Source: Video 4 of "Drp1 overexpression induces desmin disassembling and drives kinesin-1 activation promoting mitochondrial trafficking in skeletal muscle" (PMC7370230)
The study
The authors use mice that overexpress Drp1, a protein that mediates mitochondrial fission, specifically in skeletal muscle (Drp/MC mice). They study muscle tissue, single fibres and cultured myotubes to test whether and how Drp1 affects the position and transport of mitochondria.

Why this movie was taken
It is the drug test in cultured cells. Both panels show living myotubes grown from satellite cells of Drp/MC/PhAM mice, so both overexpress Drp1. PhAM is a genetically encoded photo-activatable mitochondrial label; mitochondria are green. Upper panel: not treated. Lower panel: treated for 24 h with Mdivi-1, used as a Drp1 inhibitor (1 µM according to the methods). There is no wild-type panel. Spinning-disk confocal, 60x objective, 37 °C and 5% CO2; one image every 10 s for 10 min, played at 15 frames per second. No clock, label or scale bar is visible in the frames supplied; the panel order comes from the legend.

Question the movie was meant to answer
Does Mdivi-1 treatment change how mitochondria move and change position in Drp1-overexpressing myotubes, and if so, how?

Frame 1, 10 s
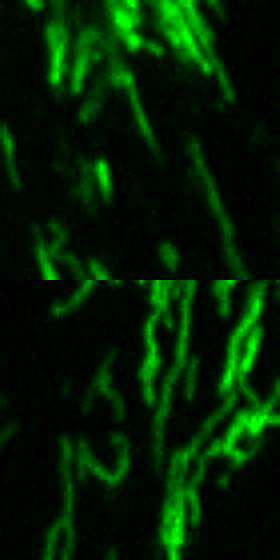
Each panel shows part of a living myotube, a multinucleated muscle cell formed by fusion of satellite-cell progeny, with its mitochondria marked by PhAM. In other work, myotube microtubules lie mostly along the cell's long axis, and kinesin and dynein pull mitochondria along them through adaptors such as Miro and TRAK. Drp1 acts on shape: it assembles around the outer membrane and constricts it until the tubule divides, while mitofusins and OPA1 fuse tubules again. Fission should therefore set the size and connectedness of the cargo that motors must move. Both cells overexpress Drp1; the test is whether 24 h of Mdivi-1 changes mitochondrial movement. The drug has already acted, so we will see a treated state rather than its onset, and Mdivi-1 also has reported effects on respiratory complex I.

The untreated myotube holds separate mitochondria, including a short rod and a small rounded body, yet also long thin tubules, so excess Drp1 has not fragmented everything. The treated myotube has more continuous, winding tubules that loop and appear to join, which fits reduced fission, though overlapping tubules can mimic junctions and local variation could contribute. In both, most mitochondria lie roughly parallel, probably following microtubules. One frame cannot yet tell us which ones move.

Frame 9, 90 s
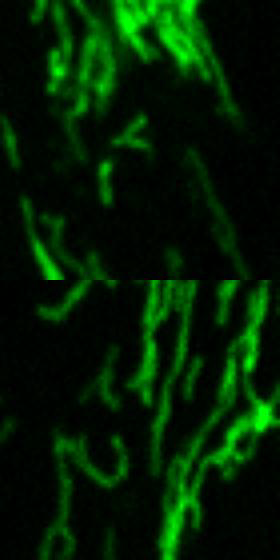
In the untreated myotube, mitochondria are pulled, released and reshaped within tens of seconds. A straight tubule anchored in the dense bundle comes free between 20 and 40 s, kinks, and by 50 s has folded into a compact Y that then stays put. That sequence suggests tension held it straight; after release, motors pulling its middle sideways or pushing microtubules could have buckled it. Drp1 fission may have freed it, but sliding out of an overlap would look the same. At the cell's left side, a thin bridge links two mitochondria at 20 s, breaks at 30–40 s, re-forms by 60 s and is gone by 70 s, as repeated joining and division, or a link drifting out of focus, would produce. The short rod and a fainter companion beside it cross at 70–80 s, and by 90 s only one bent rod is in focus; they may have fused, or the companion passed to another depth.

The Mdivi-1-treated myotube mostly holds its layout. Its tubules bend, one grows a short side spur by 50 s, and the hook's end meets its neighbour by 80 s, possibly fusing. So membranes remain dynamic, but whole mitochondria travel little, perhaps because a connected network resists hauling.

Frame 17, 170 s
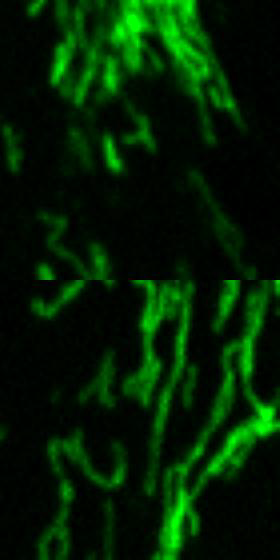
The untreated myotube now shows motors hauling whole mitochondria in both directions along its axis. The short rod lingers and bends until 140 s, then by 160 s has straightened and advanced toward the dense bundle, a pause-and-run pattern typical of microtubule transport. Meanwhile the bright rod at the cell's left slides steadily the opposite way and has nearly left the field, so kinesin and dynein are probably both active. The Y is not inert: a thin tubule from the bundle reaches it by 100 s and is gone by 130 s, while the Y puts out a thin tail of its own. This could be brief fusion and fission, or only contact.

In the Mdivi-1-treated myotube, movement is mostly at tubule ends. The long central tubule's tip advances, briefly swollen, and a thin tubule below lengthens, while the network stays in place. The hook's lasting connection supports fusion or tethering. Motors therefore still seem able to pull membrane, supporting the idea that connectedness limits whole-organelle travel.

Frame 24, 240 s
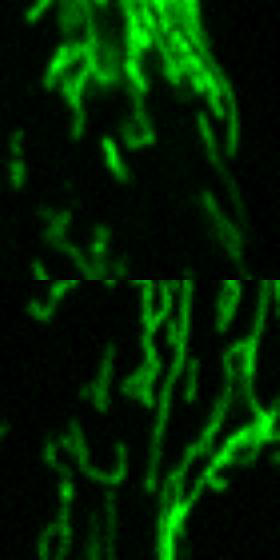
In the untreated myotube, motors now draw mitochondria out of the dense bundle and along the cell. On its right side, one tubule lengthens after 190 s with a thin leading part, and by 230 s its rear end appears clear of the bundle. This fits a motor pulling at the tip; Drp1 fission could have freed the rear, as could sliding out of an overlap. Other bundle tubules also extend by 240 s. The Y sends an arm to the short rod, touches it around 190–210 s, then withdraws and folds up. Such brief contact resembles "kiss-and-run" fusion known from other cells, but no exchange of contents is shown. The rod, despite its small size, barely moves, so being separate permits transport without ensuring it. At the cell's left, a rod narrows and by 220 s lies as two fragments end to end, a candidate for Drp1 fission.

The Mdivi-1-treated network keeps its layout. One short side branch grows and curls while another is lost, and a second thin tubule appears near the first. By 220 s a small body lies free between the central tubules, so separate pieces still form or come into focus. The hook's link to its neighbour thins and flickers after 190 s, more like a loose contact than a stable fusion.

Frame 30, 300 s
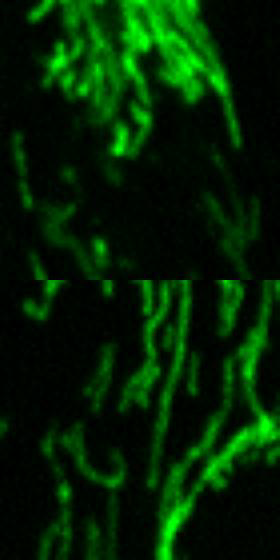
In the untreated myotube, mitochondria swap partners within tens of seconds. The Y's arm meets the short rod at 250 s, making one U-shaped outline, while its link to the bundle disappears. By 260 s the U has parted into a shorter rod and a Y stretched into a straight tubule. That fits brief fusion, then fission at a new site, perhaps by Drp1, with the Y keeping part of the rod; tilting in depth could also shorten the rod, which lengthens again by 280 s. By 270–280 s the Y looks continuous with a bundle tubule, and by 300 s the turning rod touches it again. At the cell's left, the gap between the two fragments shifts by 290 s so that the upper one is longer, which also fits fusion followed by fission elsewhere. On the right, the freed tubule's rear moves farther from the bundle, supporting whole-organelle transport.

The Mdivi-1-treated network stays in place but is not frozen. A fork between the central tubules loses one arm around 290–300 s, leaving a rounded free end, the clearest division candidate so far under the drug; the ring on the right thins at one corner. Residual fission seems likely, though a loose overlap coming apart could mimic it.

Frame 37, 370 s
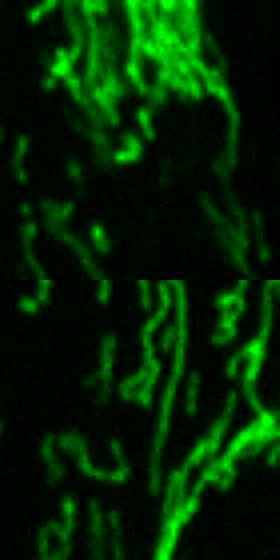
The untreated myotube now parts mitochondria after contact. The former Y shortens toward the dense bundle, touching both it and the rod at 310–320 s; by 330 s it is a small separate body, while the rod has curled into a C. Both then barely move, so separation again does not ensure transport. At the cell's left, the two fragments look like one tubule at 310 s and part again at 320 s. Because they had only just met, this fits kiss-and-run fusion, but end-to-end contact without fusion would look alike; the lower fragment later nears a tubule extending toward it. On the right, a bundle tubule lengthens, kinks, runs beside the freed tubules and by 370 s seems to meet them, probably pulled by motors.

The Mdivi-1-treated myotube also remodels: the hook's neighbour parts by 350 s, and a tubule on the right loses its upper end, which stays on the adjacent tubule as a side branch. Fission therefore probably persists. Most of the network stays put. A short separate mitochondrion slides along the long central tubule by less than half its own length between 310 and 330 s, then stops, so motors can still shift a free piece, but not far.

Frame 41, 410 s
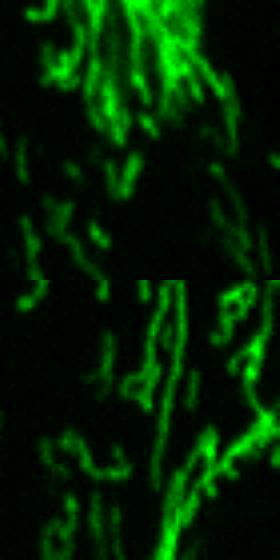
In the untreated myotube, a mitochondrion travels and changes partners almost at once. The C-shaped rod straightens by 380 s, with its lower end touching a faint tubule from the bundle. By 390 s it has moved away from the bundle with a thin arm attached, then slows as a V. Motors probably pulled it, and it may have fused with the tubule and carried off a piece after fission, though the arm could be a separate, tethered mitochondrion. The former Y touches a bundle tubule at 390 s and is separate again by 400 s. On the right, the long bundle tubule is clear of the freed tubules by 390 s: its end has drawn back and turned into a hairpin with a thin returning limb, which shortens by 410 s. Tension released by fission or by loss of contact could explain this.

In the Mdivi-1-treated myotube, the right-hand tubule's tip retracts between 370 and 380 s and thickens, probably folding onto itself and meeting its neighbour, while a ring opens higher up. The short mitochondrion along the central tubule has stalled, so here too separateness does not guarantee travel.

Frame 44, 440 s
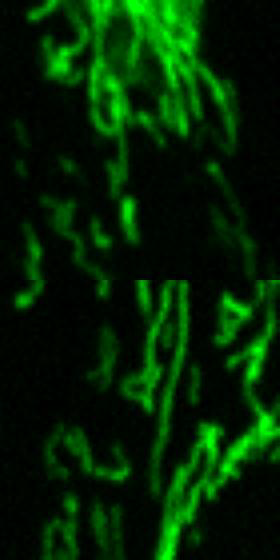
In the untreated myotube, the travelling mitochondrion sheds its thin arm and runs on. The V holds still until 420 s; by 430 s its bright arm has gone farther from the bundle, then covers less ground by 440 s, while the thin arm stays behind. A motor probably pulled the rod free, either by Drp1 fission at the bend or by breaking a tether; the clean parting somewhat favours the tethered-mitochondrion alternative raised earlier. Meanwhile a bundle tubule extends sharply between 420 and 430 s and reaches the abandoned arm by 440 s, so the same track region may carry membrane repeatedly. The former Y sends out a thin tail by 420 s and nears the bundle again, without leaving.

In the Mdivi-1-treated myotube, remodelling remains local: a tubule lengthens to meet the network near the central tubule, and the folded tip on the right spreads sideways. The short separate mitochondrion remains nearly stationary. The contrast therefore lies in whole-mitochondrion travel more than in membrane motion.

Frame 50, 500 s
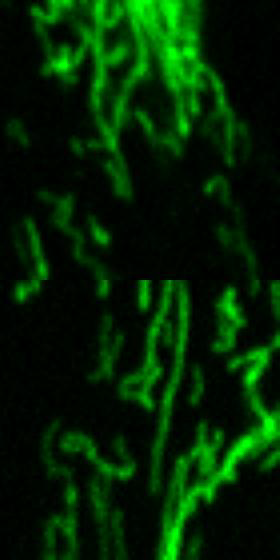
Motors in the untreated myotube complete a long haul: the bright rod freed earlier runs on away from the bundle, covering roughly half its own length every 10 s, and leaves the field by 470 s without pausing between frames. The thin arm it shed stays put, supporting the idea that the motor's pull acted on the rod alone. The bundle tubule holding that arm thins to a near-gap at 480 s, then looks continuous again by 500 s, suggesting incomplete constriction or fission followed by refusion, though a shift in depth could do the same. A small neighbouring mitochondrion reaches this junction by 490 s, forming a side bridge. The former Y turns and contacts bundle tubules but still does not travel, and the freed right-hand tubule's near end curls into a hook at 500 s, as if tension were lost.

In the Mdivi-1-treated myotube, connections change in place. On the left, an arc links to the tubule below by 490–500 s, and a faint tubule extends up to the underside of the hook. On the right, a tubule's upper continuation swings sideways to the field's edge but remains attached. No comparable haul occurs.

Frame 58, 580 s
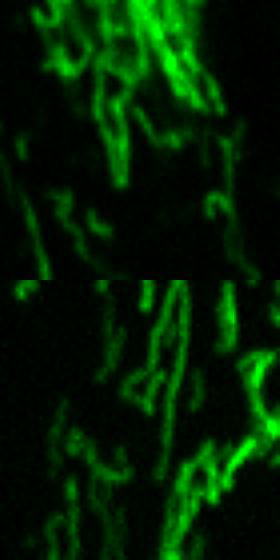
In the untreated myotube, pulling and partner exchange now reshape the bundle's edge. The tubule holding the abandoned arm extends a thin tip until 510 s, while its side bridge is lost, so that contact was brief. The tip then draws back, and by 540 s it and a neighbouring tubule end in a shared loop that persists, perhaps by end-to-end fusion or by overlap. On the right, the bundle's outer tubule parts by 530 s; its far piece curls, then by 570–580 s looks continuous with the freed tubules. Fission followed by fusion could thus pass mitochondrial membrane outward without a long haul. The former Y leaves its contact with the bundle tubules with a longer, faint extension, perhaps gained there by fusion; it stretches at 530 s, then shortens and bends sideways, as if a pull had failed.

In the Mdivi-1-treated myotube, the arc's link to the tubule below is lost by 520 s, so it was only transient. The hook's curled head stands apart from its stem at 560–570 s, and a fork on the right briefly closes into a ring at 570 s. Remodelling continues, with no whole-mitochondrion haul.

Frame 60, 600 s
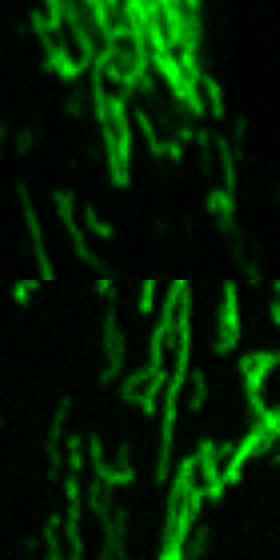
Both myotubes end the recording with mitochondria still meeting and parting. In the untreated cell, a faint small body that lay near the former Y's sideways arm meets its end around 570–580 s; by 590 s it is a compact round body and by 600 s a clear gap separates them. This fits a brief contact or kiss-and-run fusion better than a tip newly cut off by Drp1, though a thin link could have left focus. The former Y barely moves, and the freed tubule's hook tightens into a compact curl.

In the Mdivi-1-treated cell, the curled head already parted from the hook opens out by 590 s into a short beaded rod lying end to end with the tubule below, whose tip has moved up. A narrow gap remains, so they meet without clear fusion. The lasting loss of the head suggests that division persists under the drug.

Over 10 min, whole-mitochondrion hauls occurred mainly in the untreated myotube, while the treated network remodelled in place. Reduced fission may explain this by keeping cargo connected, but one cell each and Mdivi-1's reported complex I effects (PMC8944504) leave other causes open.

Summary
In myotubes, motors haul mitochondria along mostly lengthwise microtubules (PMC4423121 for their layout), while Drp1 fission and mitofusin/OPA1 fusion set how much cargo is joined together; this much is known from other work. In the untreated Drp1-overexpressing myotube, a straight tubule came loose and folded by 50 s, a bright rod at the cell's left slid away by 170 s, and a tubule left the dense bundle by about 230 s. From 250 to 410 s mitochondria repeatedly touched, merged in outline and parted. A rod then shed its arm at 430 s and left the field by 470 s, covering about half its length every 10 s. Movement in both directions suggests both kinesin and dynein. By 600 s bundle tubules reached farther along the cell than at 10 s.

The Mdivi-1-treated myotube kept its layout: the long central tubule and the branched network on the right stayed recognisable, though they crept slightly. Its membranes still worked locally, growing and losing branches, parting a fork around 300 s, and separating the hook's head by 560 s.

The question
Largely answered for these cells: mitochondria change position less after Mdivi-1. Long travel of whole mitochondria was seen mainly in the untreated myotube (about 90–170, 190–230 and 430–470 s). Mitochondria lying clearly outside the area occupied 1 min earlier (by about one tubule width) made up about 6% of the labelled area in the untreated myotube and about 1% in the treated one. In the study's Video 2, the same measure gives about 2% in a wild-type myotube and 6% in a Drp1-overexpressing one, so the treated cell resembles wild type at this time scale. Over nearly 10 min the gap narrows, to about 34% against 18%, because the treated network also bends and creeps. This fits Mdivi-1 reducing transport and repositioning, probably through reduced fission and larger connected cargo. The movie cannot prove that mechanism: it shows one field per condition and no pre-drug period, and shifts in depth could mimic some changes. Apparent divisions continued under the drug, and reduced complex I-dependent respiration (PMC8944504) could also slow movement.

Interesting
1. Small separate mitochondria often stayed put. In the treated cell, one beside the central tubule shifted by no more than about half its length, partly back and forth; in the untreated cell, the former Y lingered. Being separate may permit travel without causing it, so tethering or motor recruitment could limit it. Fairly sure of the behaviour. Test: track motility against size with labelled microtubules and Miro/TRAK, and compare Drp1 knockdown with Mdivi-1.

2. Apparent fission and fusion persisted under Mdivi-1. Drp1 may be only partly inhibited; in vascular smooth muscle cells the drug hardly changed Drp1's GTPase activity but reduced its activating phosphorylation (PMC7490562). Moderately sure, since overlap can mimic both. Test: image Drp1 puncta at division sites, and photo-activate single mitochondria to see whether label spreads.

3. Untreated mitochondria met, changed length and parted (250–260 s by the Y; 280–320 s at the cell's left) or folded after release (20–50 s). Brief fusion followed by fission is frequent in other cells (PMC3359327); motor tension may help drive the separation, and membrane may pass outward by relay. Uncertain. Test: photo-activate bundle mitochondria and follow their label, with and without acute motor inhibition or microtubule depolymerisation.

